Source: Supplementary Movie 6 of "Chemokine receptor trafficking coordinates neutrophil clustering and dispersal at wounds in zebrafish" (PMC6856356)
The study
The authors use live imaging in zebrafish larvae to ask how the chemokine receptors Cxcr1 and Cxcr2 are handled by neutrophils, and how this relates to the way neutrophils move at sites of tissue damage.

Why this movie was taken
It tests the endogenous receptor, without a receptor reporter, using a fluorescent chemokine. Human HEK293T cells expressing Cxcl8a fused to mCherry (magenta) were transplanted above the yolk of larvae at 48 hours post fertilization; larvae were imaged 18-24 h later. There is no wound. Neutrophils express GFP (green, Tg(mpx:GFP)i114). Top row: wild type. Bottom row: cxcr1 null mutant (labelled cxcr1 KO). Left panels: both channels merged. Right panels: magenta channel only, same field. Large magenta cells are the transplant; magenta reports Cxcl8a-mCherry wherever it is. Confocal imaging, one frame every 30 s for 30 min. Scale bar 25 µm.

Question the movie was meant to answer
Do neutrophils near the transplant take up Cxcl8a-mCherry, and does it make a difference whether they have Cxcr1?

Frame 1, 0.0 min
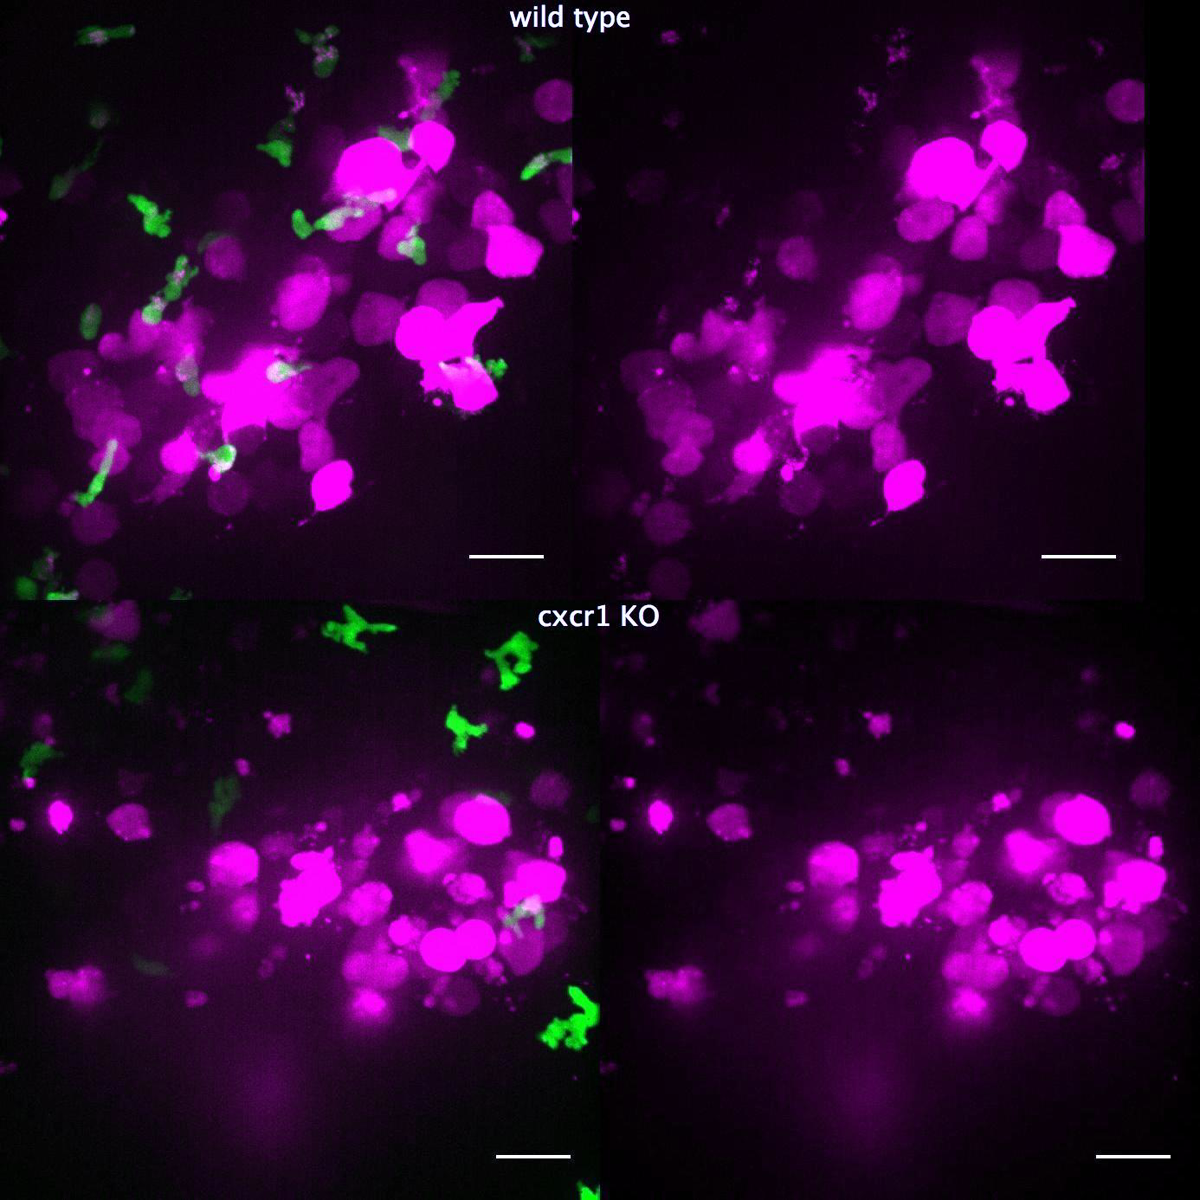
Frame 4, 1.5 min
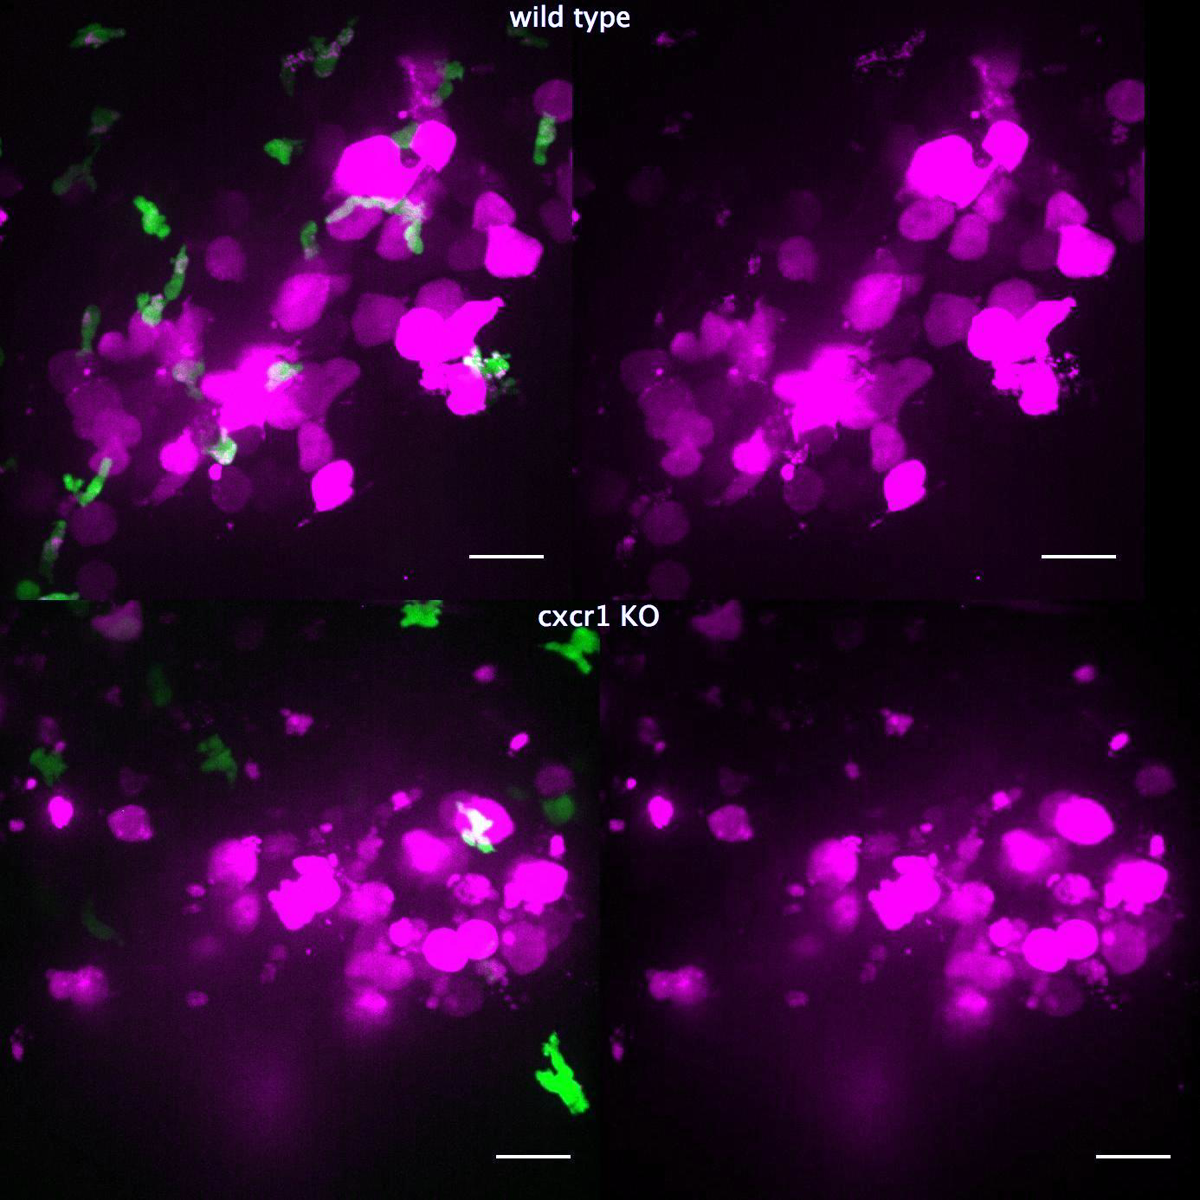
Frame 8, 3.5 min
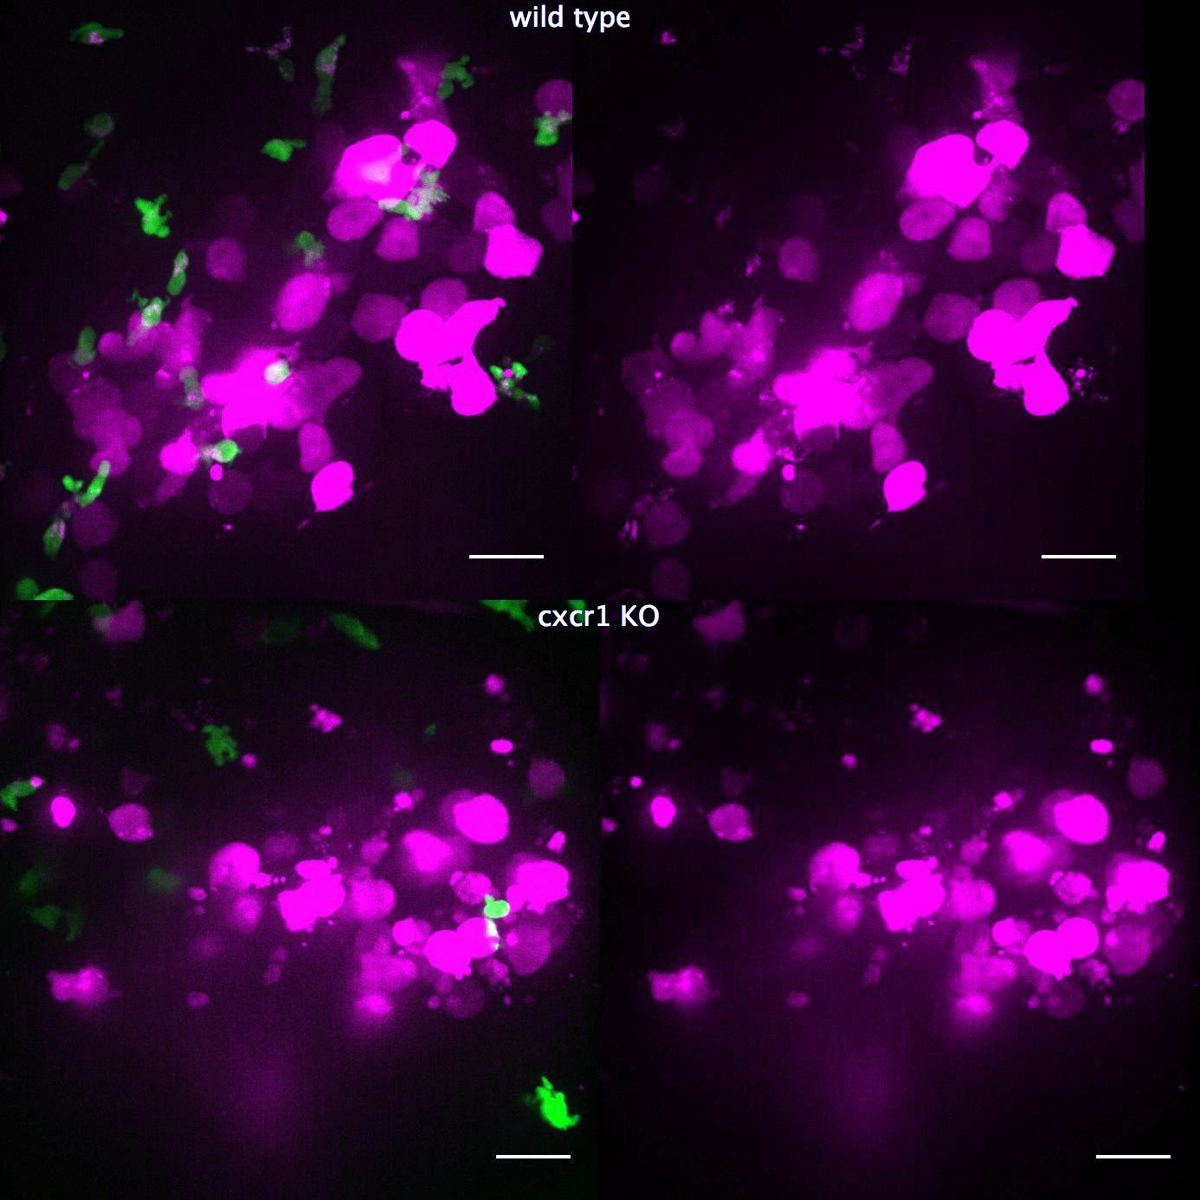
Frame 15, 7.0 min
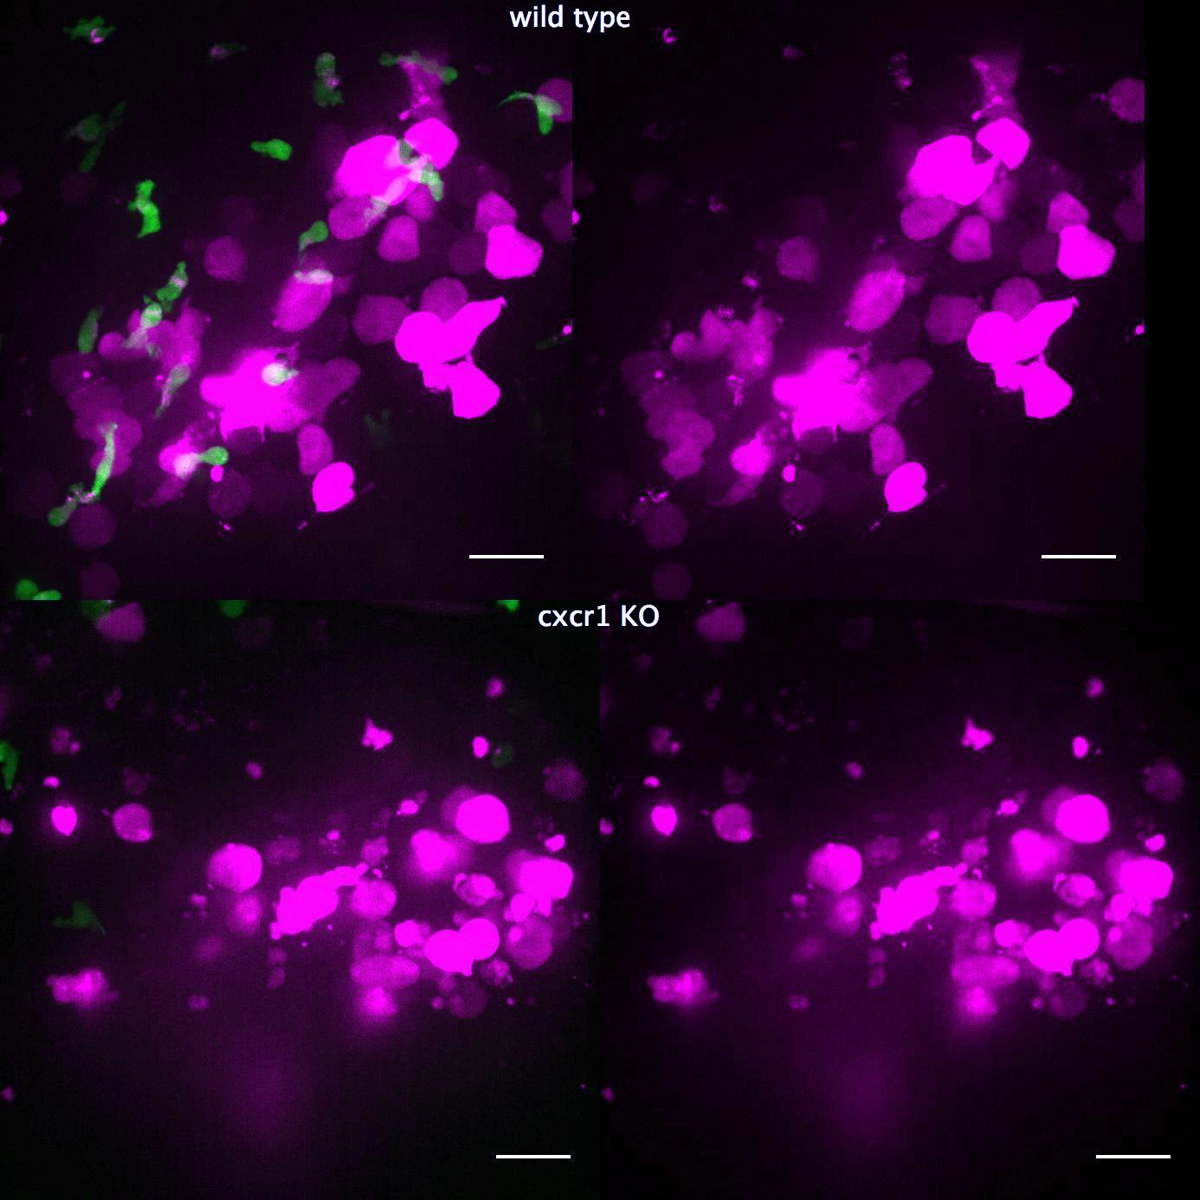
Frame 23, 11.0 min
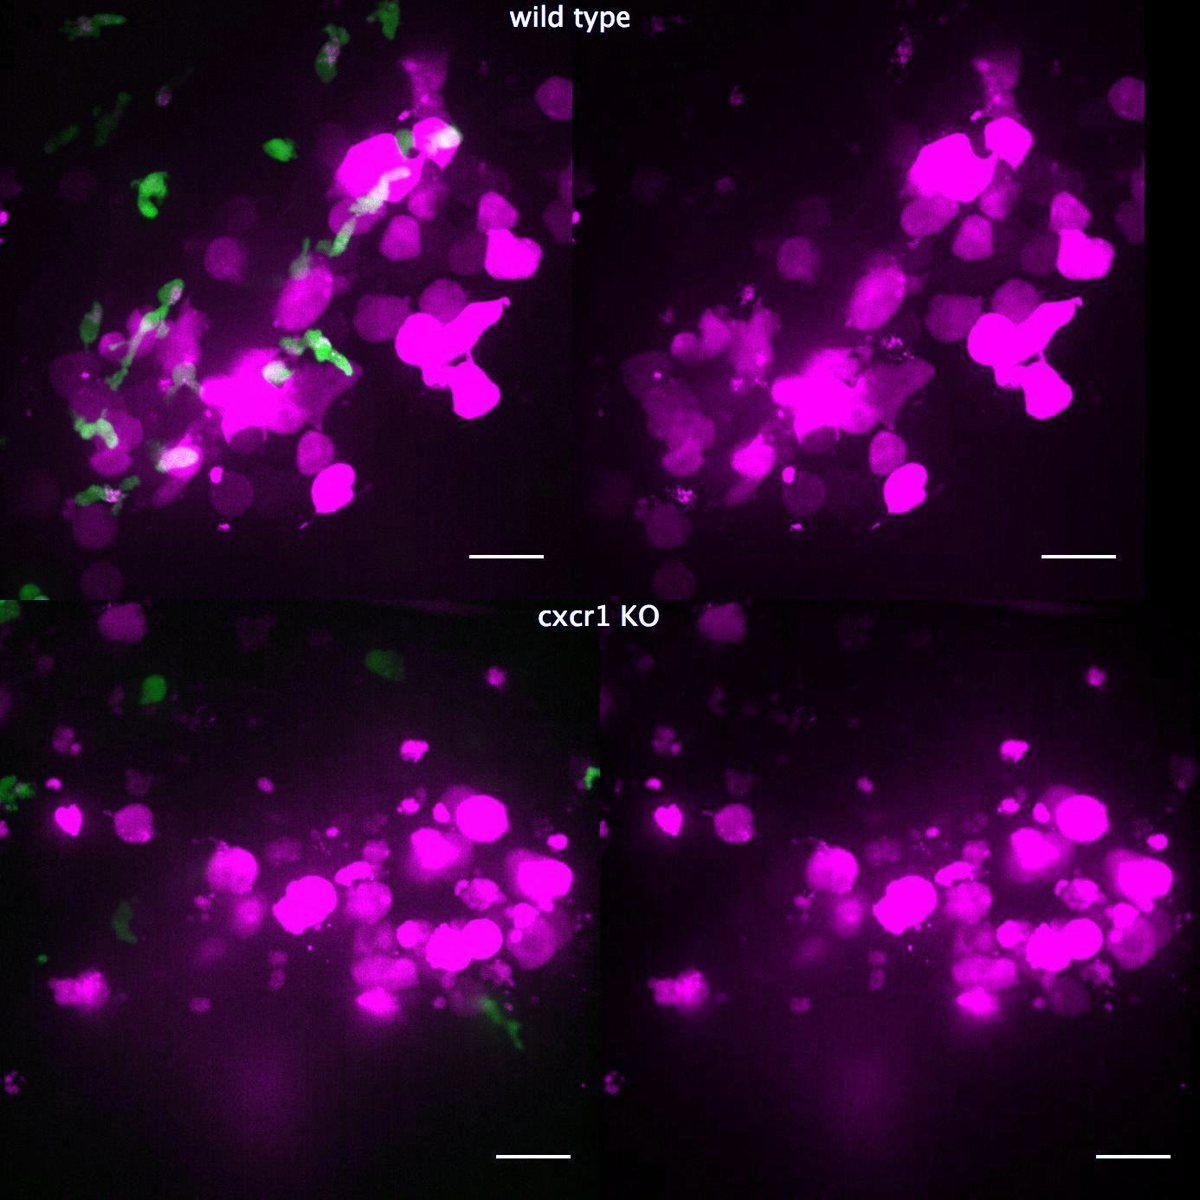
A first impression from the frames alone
Two separate mCherry-positive bodies without bright neutrophil GFP converge on the same source cell and stay there. A star-shaped mCherry body moves steadily across open tissue, about 45-50 µm in 12-13 min (roughly 4 µm/min). It reaches the upper left flank of the upper source cell by about 13.5 min and remains beside it. A second compact body starts on the other side, holds a fairly constant size, and drops about 10-15 µm onto the top of the same source cell between about 7 and 8.5 min. Nearby bodies hardly move, so tissue drift does not explain it. Inference: macrophages that already hold transplant material are returning to the source, so a non-neutrophil phagocyte is attracted without Cxcr1. If so, the mutant field contains a second immune population that competes for Cxcl8a-mCherry and debris. The notes followed one body to 11 min but not its arrival or the second body.

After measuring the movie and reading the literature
Two unlabelled debris bodies: one stays, one leaves
In one mutant fish, two red bodies without neutrophil label move on their own and reach the same transplanted cell, but only one of the two stays; they may be debris inside unlabelled scavenger cells, though no scavenger marker was used and homing to that cell is not shown.

What cannot be tested comes first. This movie has no macrophage marker, no mCherry-only transplant and no depth information. Cell identity, the cause of the movement and true contact therefore remain inferences.

In the cxcr1 mutant panel, two mCherry-bright bodies reach the outline of the same transplanted cell. The first reader said both stay. Of two, one stays.

The star-shaped body covers 75 µm of path and 56 µm net in 15.5 min, ending 24 µm from the cell's centre. It then merges with the outline and, by eye, remains there to the end. Small static neighbours wander about 4-5 µm and the source cell 6 µm. The surroundings are not still, however: 10 of 21 tracked bodies have an extent above 6 µm.

The compact oval drops onto the cell between 7 and 8.5 min. The source silhouette swells for four frames and shrinks back as an oval of similar size comes out on the left. After two more hidden frames it reappears, and it ends 34 µm away, having started 33 µm away. Its identity across both gaps is inferred.

Green was then checked at every tracked position. Medians are 9.1 for the star and 11.9 for the oval, against 10.3 and 10.8 for static bodies of matching brightness. The oval is slightly raised, and the star reaches 20.5 in one frame with other green nearby. Faint neutrophils are about 30. Weak GFP is thus unlikely, not excluded.

The best explanation, about 65%, is debris carried by unlabelled phagocytes, probably macrophages. It would be ordinary: in mpo:GFP larvae, GFP-negative macrophages hold the larger engulfed clumps (PMC3001901), and zebrafish macrophages engulf transplanted human cells (PMC11063059).

Attraction without Cxcr1 does not follow. For it: the star's approach, and 8 of 10 displaced bodies ending nearer the transplant centre, though most moved little. Against it: one of two bodies leaves and a third turns back in part. Randomly turned copies of the star track approach this cell as well in 4% of cases, with the target picked afterwards, and the transplant centre in 17%. Competition for Cxcl8a is untested, because mCherry cannot distinguish captured chemokine from swallowed cell pieces.

The paper measures mCherry only inside GFP-segmented neutrophils. The passages read and Supplementary Fig. 5 do not mention these bodies. No other movie shows a transplant by its caption. What is new is one small instance of a known behaviour, in one larva.

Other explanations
1. Living HEK293T cells or fragments moving on their own: about 15%. For: same colour; star could be a blebbing cell; other transplant bodies also shift by 6-14 µm. Against: star path of 75 µm in 15.5 min. 2. Neutrophils with weak or lost GFP: about 10%. For: mpx:GFP brightness varies in this field, and compact-body green is slightly raised. Against: no frame of the compact body exceeds 13.3 on the disk measure, while faint neutrophils are about 30. 3. Debris pushed or pulled by passing GFP neutrophils: about 8%. For: a dim neutrophil passes the compact body in frames 13-17, and green was near the star in frames 16, 29 and 32. Against: that neutrophil goes up as the body goes down; no green is near in most frames. 4. Drift alone: about 2%. Separate from cause: projection may create the apparent contact, since the compact body may have passed above or below the cell; the movie cannot say. Cxcr1-independent attraction to Cxcl8a is a possible reason for the movement, not a rival identity; it is untested.

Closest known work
Nearest: PMC3001901 (opened). Same: mpo:GFP zebrafish larvae in which GFP-negative macrophages hold the larger clumps of fluorescent debris and neutrophils smaller fragments. Differs: the larva's own transformed cells; identified with L-plastin. PMC11063059 (opened). Same: human cells transplanted into zebrafish, phagocyte clearance filmed. Differs: blood-lineage cells, macrophage marker, no chemokine. PMC7895829 (opened): phagocytic innate cells in tumour xenografts; no tracking found in the passages read. PMC6125480 (abstract only): Cxcr1 and neutrophil recruitment. Left as new: only that two GFP-negative mCherry bodies reach one Cxcl8a source cell in a cxcr1 mutant, one staying and one leaving; a small instance of a known behaviour. Searches found no direct test of zebrafish macrophage attraction to Cxcl8.

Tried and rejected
Whole-panel registration gave sideways shifts of up to 6 px that moving cells could produce, so individual objects were tracked. Four seed points for static objects missed and gave no data. The census found 8 of 10 displaced mutant bodies nearer the transplant centroid. This favours homing on its face, but most of these moved only 2-9 µm, near drift, so it was not counted as homing; it is reported because it goes against my reading. The star track jumps to a fragment after frame 32 and was then judged by eye. In a check one static reference (lowR) was crossed by a bright neutrophil in some frames (95th percentile 145), so its median is used. A first claim that most similar bodies were nearly still was dropped: 10 of 21 exceeded 6 µm extent. The first script failed on an import.

